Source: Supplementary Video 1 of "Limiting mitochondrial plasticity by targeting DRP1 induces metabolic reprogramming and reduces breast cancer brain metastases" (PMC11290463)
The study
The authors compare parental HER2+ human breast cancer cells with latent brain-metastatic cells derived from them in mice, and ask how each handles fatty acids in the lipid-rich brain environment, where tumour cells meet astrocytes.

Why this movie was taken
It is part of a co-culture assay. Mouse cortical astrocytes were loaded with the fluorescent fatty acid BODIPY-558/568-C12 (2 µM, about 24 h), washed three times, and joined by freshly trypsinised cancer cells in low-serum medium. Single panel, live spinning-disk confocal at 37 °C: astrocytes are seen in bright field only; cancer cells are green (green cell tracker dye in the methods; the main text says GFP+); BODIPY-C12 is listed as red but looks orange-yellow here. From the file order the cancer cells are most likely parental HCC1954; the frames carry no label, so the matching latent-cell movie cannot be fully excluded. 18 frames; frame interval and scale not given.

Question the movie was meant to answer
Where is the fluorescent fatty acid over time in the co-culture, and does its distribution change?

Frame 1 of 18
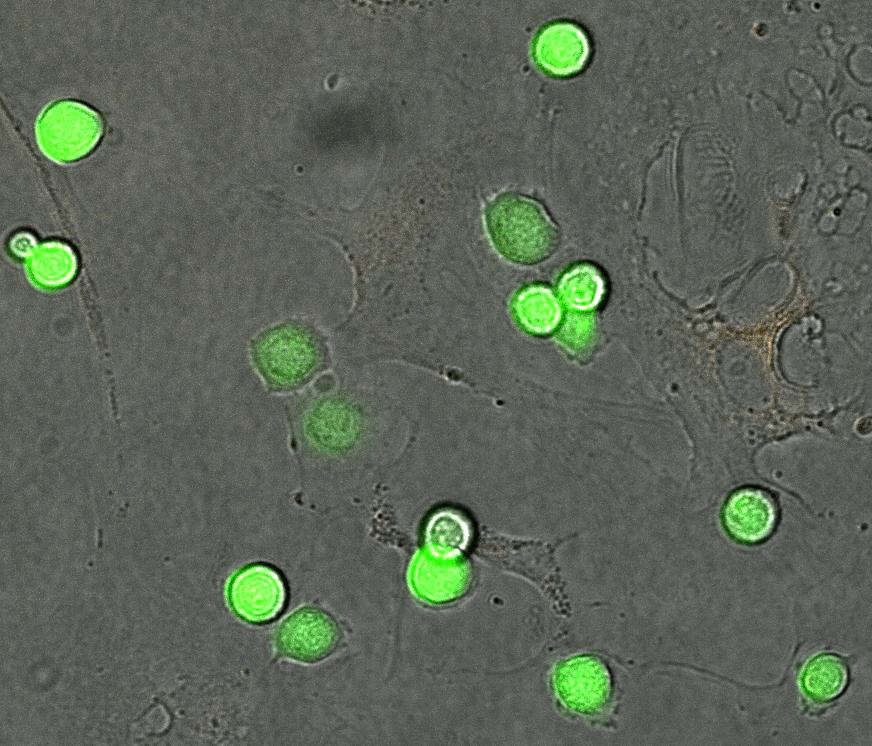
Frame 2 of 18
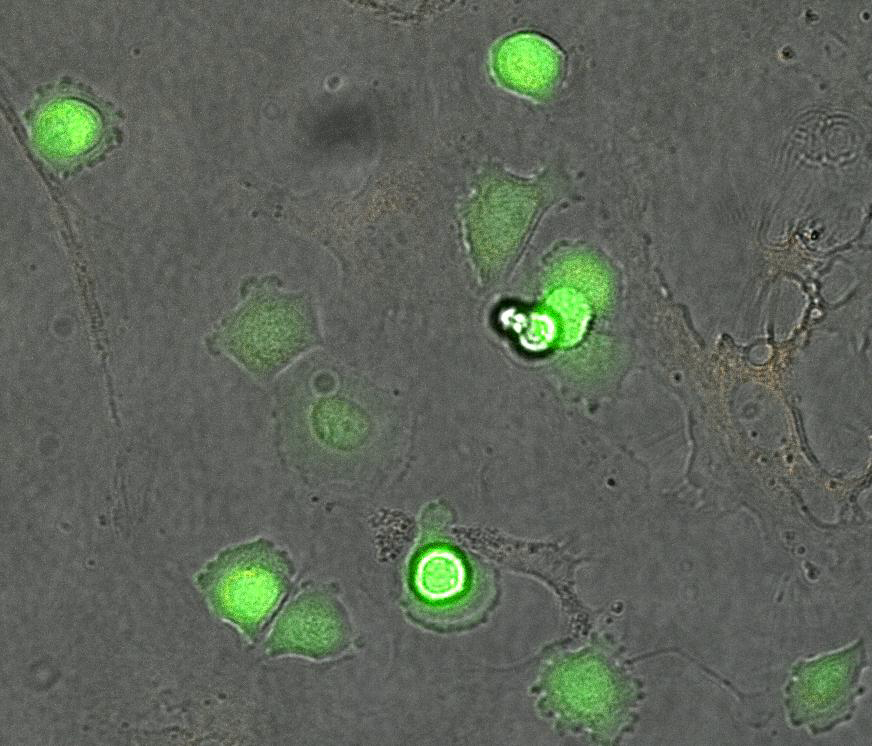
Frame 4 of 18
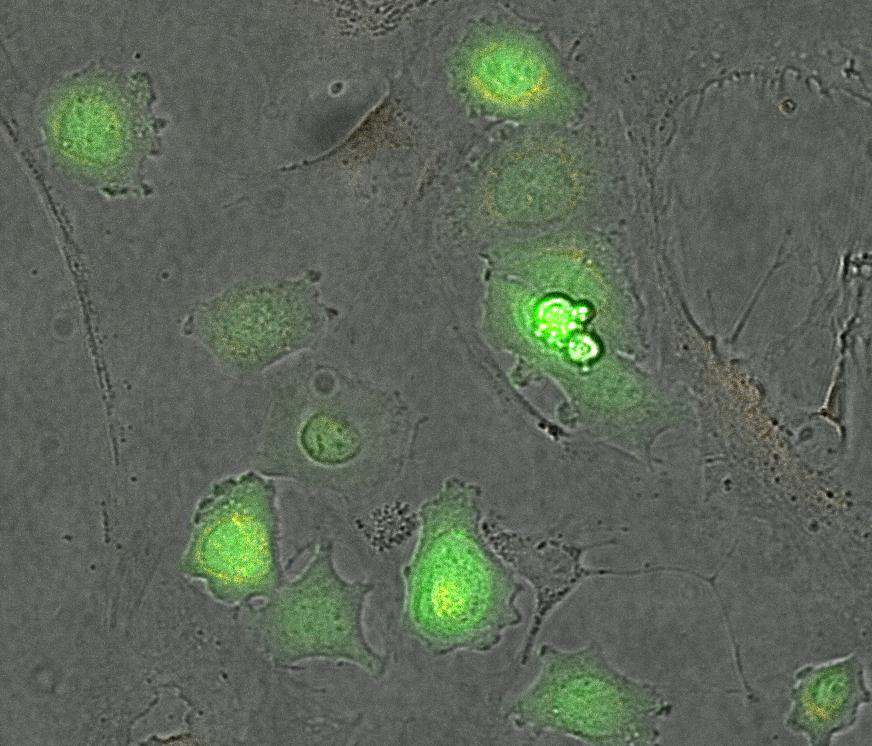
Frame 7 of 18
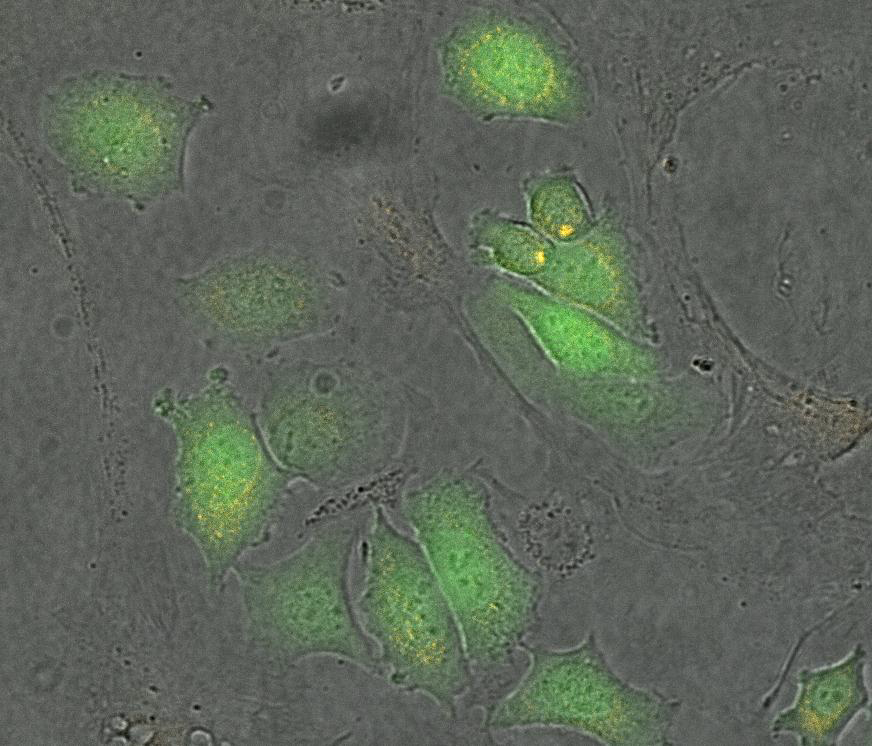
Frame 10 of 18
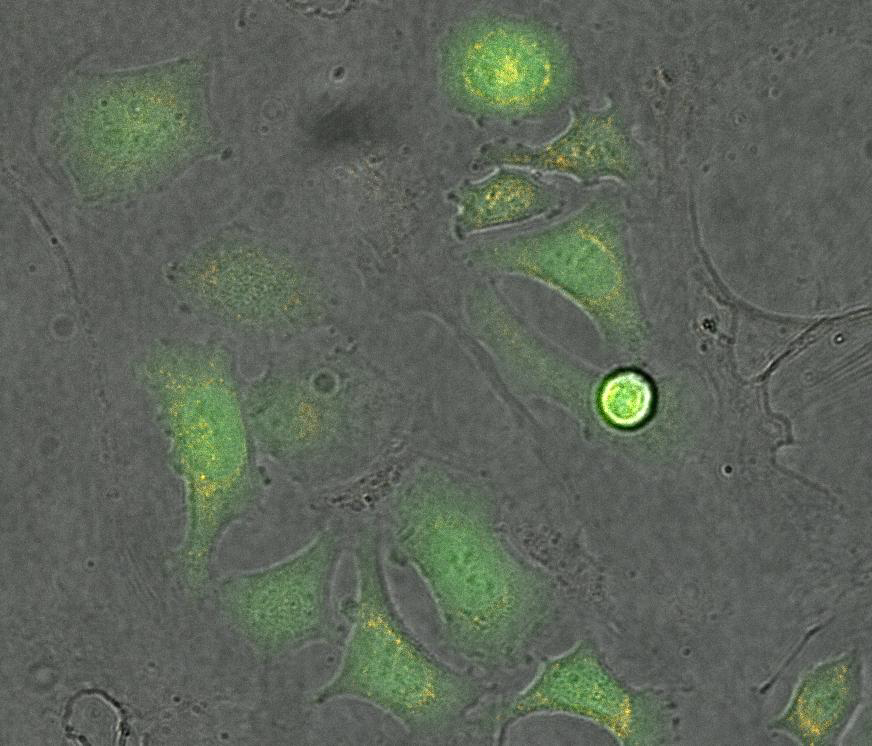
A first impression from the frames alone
Cancer cells fill with fatty acid before the in-view astrocyte visibly empties. Cancer cells show first specks in frames 2-3, convincing perinuclear C12 by frame 4, and about a third more by frame 7. The central astrocyte still holds C12 in frame 7, then falls to about a tenth by frame 10, while cancer-cell C12 rises only slightly. The astrocyte's main visible loss therefore comes after the cancer cells' steep gain, which is not what simple one-to-one donation from this cell would give. Inference: early uptake may draw on a dissolved or surface-bound pool, on unseen astrocytes, or on astrocyte C12 too diffuse to see. The later astrocyte loss may be oxidation, thinning or a focus change.

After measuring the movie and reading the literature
One astrocyte cannot time fatty acid transfer
Faint astrocytes do still hold fluorescent fatty acid while cancer cells are gaining it, but only two of four trackable cancer cells were nearly full by then, and focus changes, cell movement and the small amount in any one astrocyte mean the movie cannot show that the cancer cells fill before the astrocytes empty.

The tests that would decide this (z-stacks, loaded wells without astrocytes, conditioned medium) cannot be run from the file. What follows is about what is seen; the source of the dye is untested.

The assay asks whether fatty acid stored in astrocytes reaches breast cancer cells. The first reader saw cancer cells fill first and a neighbouring astrocyte empty later. The field is the parental (Pa) one shown in Extended Data Fig. 1e; its stills suggest about 1.25 h per frame (inferred), so these events take hours.

Part of the observation holds. Summed cancer C12 roughly doubles by frame 4 and gains another third by frame 7, while the central astrocyte still holds its dye. All 4 astrocyte regions measured in the two co-culture movies still show dye in frame 7.

The contrast drawn from it does not hold in general. Of 4 undivided parental cells that could be measured, 2 were nearly full by frame 7 and 2 only about half full. In the latent-cell movie 0 of 5 had reached 75%. The central astrocyte falls to about half to two thirds by frame 10, not to a tenth; it is thin and mobile, and a fixed box gives false swings. Frame 10 is also softer than frames 7 and 11, and cancer signal follows focus (rho 0.74). The right-hand astrocyte partly leaves the view.

Some results favour the first reader. With rounded regions left out, the late rise in the parental total shrinks from about half to about 14%. In the latent movie the bottom astrocyte loses its dye after frame 8. A true lag is therefore not excluded, and I have lowered my confidence to about 0.6.

'Not one-to-one donation from this cell' is right, but from amount rather than timing: its visible dye is at most 46 units against a summed cancer gain of 583 by frame 7. That is expected when many astrocytes share a medium, though one optical section samples thin and thick cells unequally.

The paper plots steady cancer-cell uptake to 22.5 h (Fig. 1e), about half of it by 7.5 h in Pa cells, and I found no astrocyte curve. Transfer of labelled fatty acid between separated cells is established.

Best reading: gradual, variable uptake from a pooled supply. A leftover dye pool remains possible: haze fades early in 2 of 2 co-culture movies, but it is only a few grey levels, and the washes and 1 h rest argue against much of it.

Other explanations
1. Leftover dissolved or surface-bound dye feeds early uptake (about 0.17). For: dim haze fades in the first frames in 2 of 2 co-culture movies; 2 of 4 parental cells fill early. Against: three washes and 1 h in fresh medium first; 0 of 5 latent cells fill early. The haze is a few grey levels and may be thin astrocyte or out-of-focus light. Untested.
2. Real astrocyte lag: stores are replenished or released late, so donors empty after recipients fill (about 0.12). For: bottom astrocyte in Video 2, central astrocyte intact in frame 7. Against: cancer filling is not complete by then in most cells.
3. Late astrocyte loss mainly by oxidation or bleaching (about 0.05). Against bleaching: latent-cell orange keeps rising under the same imaging. Oxidation untestable here.
4. One-to-one donation from the neighbour (about 0.02). Against: visible budget too small.
5. Early cancer gain is only green bleed-through (about 0.04). Against: green is flat in frames 1-5 (4207, 3892, 4303, 4338, 4058) while orange rises at all three bleed values and specks rise 31.9 to 57.5 in frames 1-4.

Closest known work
Nearest opened: PMC9285924, a protocol using the same dye to follow transfer from neurons to glia on separate coverslips, with wash, 1 h chase and conditioned-medium controls. Same logic; different donor, recipient and direction; no donor-versus-recipient time course in passages read.
PMC11290463 (source, opened): same movie, cancer side only.
PMC8100891 (opened): BODIPY-loaded, washed adipocytes feed leukaemia cells across transwells; no live donor tracking in passages read.
PMC5237166 (opened): breast cancer cells deplete adipocyte fat and receive labelled fatty acid; bulk assay.
PMC6006729 (abstract only): adipocyte lipid to breast cancer cells across transwells.
Left as new: only a weak, unproven lag between donor loss and recipient gain.

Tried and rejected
Fixed ROI on the central astrocyte (it moves through). Global orange threshold for astrocytes (includes haze; replaced by regions with local background). The 'top' cell (rounds up and leaves its box); 'mid' and 'triang' boxes (contaminated or almost no change). Rounded-cell exclusion also removes some bright flat edges and whole cells at frame 11, so its total is a lower bound. Bleed 0.08-0.18 changes the frame-1 cancer level ten-fold (56-524) but moves summed gain fractions by at most 0.04; per-cell shares at frame 7 shift little except UL (0.97-1.42). Astrocyte steps versus sharpness: not significant for central and right (rho 0.26, 0.36; p 0.43, 0.27), upper-left haze rho -0.56 (p=0.07), Video 2 bottom rho 0.62 (p=0.04), right-middle 0.01; so focus is shown to distort the cancer curve and one astrocyte, not the central one. Whole-field red in Videos 3 and 4 changes little early and cannot test donors. Literature searches found no timing study; some returned off-topic papers, so absence is weak.

